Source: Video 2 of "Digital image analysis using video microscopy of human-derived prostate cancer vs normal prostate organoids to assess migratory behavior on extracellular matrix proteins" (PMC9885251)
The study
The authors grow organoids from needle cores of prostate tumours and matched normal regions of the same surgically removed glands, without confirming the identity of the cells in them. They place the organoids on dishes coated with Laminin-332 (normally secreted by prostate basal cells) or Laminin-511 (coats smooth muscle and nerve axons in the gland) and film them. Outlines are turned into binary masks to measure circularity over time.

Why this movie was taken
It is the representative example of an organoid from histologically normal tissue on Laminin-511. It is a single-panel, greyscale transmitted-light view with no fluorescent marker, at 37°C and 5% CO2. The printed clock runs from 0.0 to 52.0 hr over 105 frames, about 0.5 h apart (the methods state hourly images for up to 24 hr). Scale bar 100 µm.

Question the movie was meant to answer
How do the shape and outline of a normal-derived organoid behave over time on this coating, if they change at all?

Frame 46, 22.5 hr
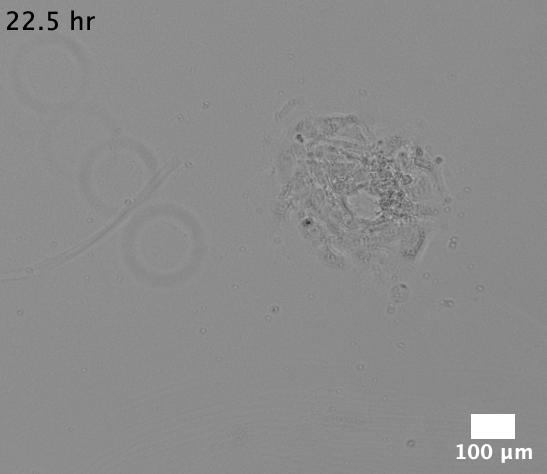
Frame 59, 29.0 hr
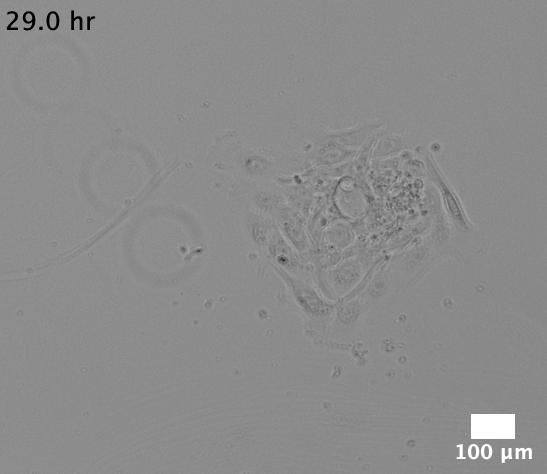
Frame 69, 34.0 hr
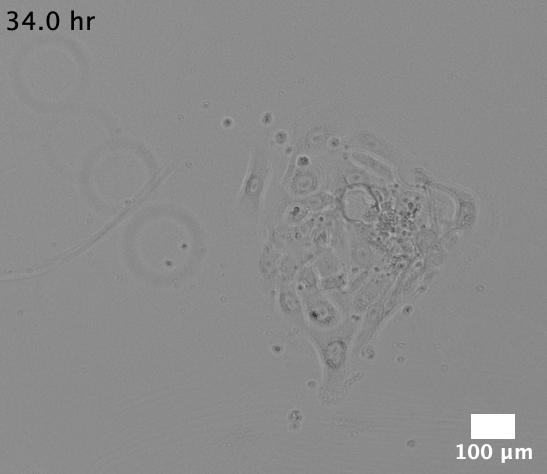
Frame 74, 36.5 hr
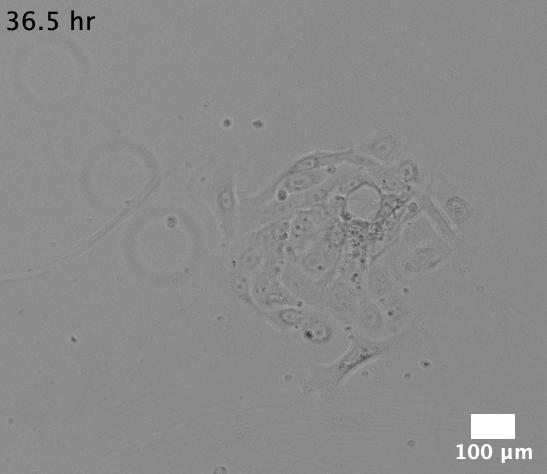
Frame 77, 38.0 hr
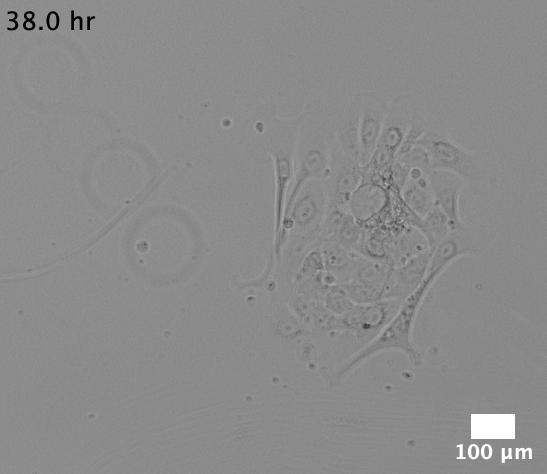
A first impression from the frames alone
One cavity keeps nearly constant size for about 30 hr while everything around it rearranges. Seen: a clear space about 80 µm wide by the printed bar persists from about 21.5 hr to the end. It is pulled into corners at 50.5-51 hr but softens again at similar size, while the sheet roughly doubles in width and its neighbours change. Other gaps (right flank at 33-34 hr, lower left at 46-47 hr) open and vanish within hours. Inference: a bare hole should close or widen with traction, so a conserved volume is more likely, either a lumen sealed by several cells or one giant vacuole. At 51 hr the rim tapers into points like a single stretched cell wrapped around a vacuole, and at 52 hr a nucleus lies against it. If the printed bar is about threefold too short, the cavity is about 25-30 µm, feasible inside one cell. A retained lumen would mean apical polarity survives loss of the ball.

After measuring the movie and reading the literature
A clear cavity outlasts the organoid's collapse
In one filmed ball of prostate cells that flattened into a moving sheet, a single clear rimmed space opened inside it and kept almost the same outline area for about 30 hours while the sheet around it grew and changed shape.

No available test shows that this cavity is sealed, apical or of constant volume, and the one attempt to detect a roof failed its control. What is established is the behaviour of one cavity in one organoid.

An organoid from histologically normal prostate sits as a ball on Laminin-511 for about 20 h, then collapses into a migrating sheet. As it flattens a clear, dark-rimmed space opens in its core: not visible up to frame 42, a pale patch at 43, distinct at 44-45. Traced in 59 of 60 frames from 22.5 to 52 h, it covers 918 ± 61 px² (CV 6.6%) with no significant trend. The tracer does not force this: at random places in the sheet its areas vary by 48%. Meanwhile the thresholded sheet grows more than 2.5-fold and the cavity drifts 68 px. Cavity area is weakly and not significantly related to sheet area (rho 0.25, p=0.055).

Ordinary gaps appear to come and go within hours and mostly have weaker rims. This contrast is partial. One gap's rim overlaps the weakest cavity frames, a few gap areas were similar between frames, and no gap was traced throughout.

The best reading is a fluid lumen bordered by several cells. It opens from the core, travels with the tissue, and holds passing ring-like bodies or arcs within its outline. A hole with a tensed rim, one giant vacuole and a soft Matrigel remnant all remain possible. The bar is the same 44 px in four movies and would make nuclei 35-50 µm; the cavity is probably 25-30 µm, small enough for one cell.

By eye, 2 of 5 other movies show a core cavity: a normal organoid on Laminin-332 and a tumour organoid on Laminin-511, where it changes shape and partly divides. None was seen in the tumour organoid on Laminin-332 or in either RWPE-1 spheroid. So a core cavity recurs, but constant size is shown once and Video 4 does not suggest a rule.

The paper measures outlines; Figure 1B shows the cavity at 23 h without comment, and Figure S1 and the supplementary text do not mention it. The nearest paper opened describes size-regulated lumens in MDCK spheroids; lumens coexisting with basal spreading are also known. What is left as new is a single cavity's constancy through flattening. Confocal stacks with an apical marker, dextran in the medium, and area traces of gaps and of the other movies' cavities would settle it.

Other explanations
1) Open hole held by a tensed rim or by stretched cells (about 25%). For: four-cornered rim at frames 99-103; a fairly plain interior in many frames; rim contrast overlaps one real gap (frame 67); a few fitted gaps also had similar areas between frames. Against: the thick dark rim is absent from most gaps, and cells on a laminin coat would be expected to crawl in (inference). 2) Giant vacuole or intracellular lumen of one cell (about 15%). For: about 25-30 µm after scale correction; the rim resembles a stretched cell at frames 102-105. Against: opens from the ball core with a scalloped outline, and by eye borders several cells and the debris cluster. 3) Soft inclusion such as a Matrigel remnant (about 15%). For: constant size, moves with tissue, organoids were recovered from Matrigel by pipetting. Against: changes between round, oval and cornered within a frame. 4) Imaging artefact (<2%): it moves, deforms and is absent before frame 43; the doubtful bar does not affect constancy in pixels.

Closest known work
Nearest opened: PMC8460836 (passages), MDCK lumens in Matrigel spheroids; small ones are irregular, those of about 10 µm radius rounder, with apical domain size and pressure both shaping them. Same: a lumen whose size and shape are regulated. Differs: 3D, no spreading on a dish; there the lumen is proven, here it is not. PMC7593581 (passages): apical lumens form in neural colonies while cells spread basally; new lumens, not retention of one. PMC4309897 (passages): keratinocyte sheets close non-adherent gaps by actomyosin tension, 200 µm gaps barely close; bears on the hole rival. PMC8358442 (passages): ovarian spheroids with a lumen, adhesion scored; lumen fate after attachment not found in the passages read. PMC9885251 (opened): source, cavity not described. Not opened: PMC11949850, PMC11269295, PMC4329815. Left as new: only the roughly 30 h size constancy of one cavity through the flattening of a prostate organoid.

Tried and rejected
Roof test from interior texture: central-disc SD is 1.67-7.92 in 59 frames against a median-background 0.81-1.24, so it exceeds median background in all 59, but is at or below the roughest background disc in 24 of 59; gap discs score 0.83-9.41, so it cannot tell a roof from edge fringes and debris. Automatic hole counts missed the cavity itself, so are not used as a lifetime control. Not run: frame-by-frame area traces of gaps and of the cavities in Videos 1 and 4, and tracking of neighbouring cells. First centre-finding for Video 1 locked onto the scale bar, replaced in checks. Dirt, splicing and focus as causes of the cavity: rejected. Contours at frames 45 and 75 redone.

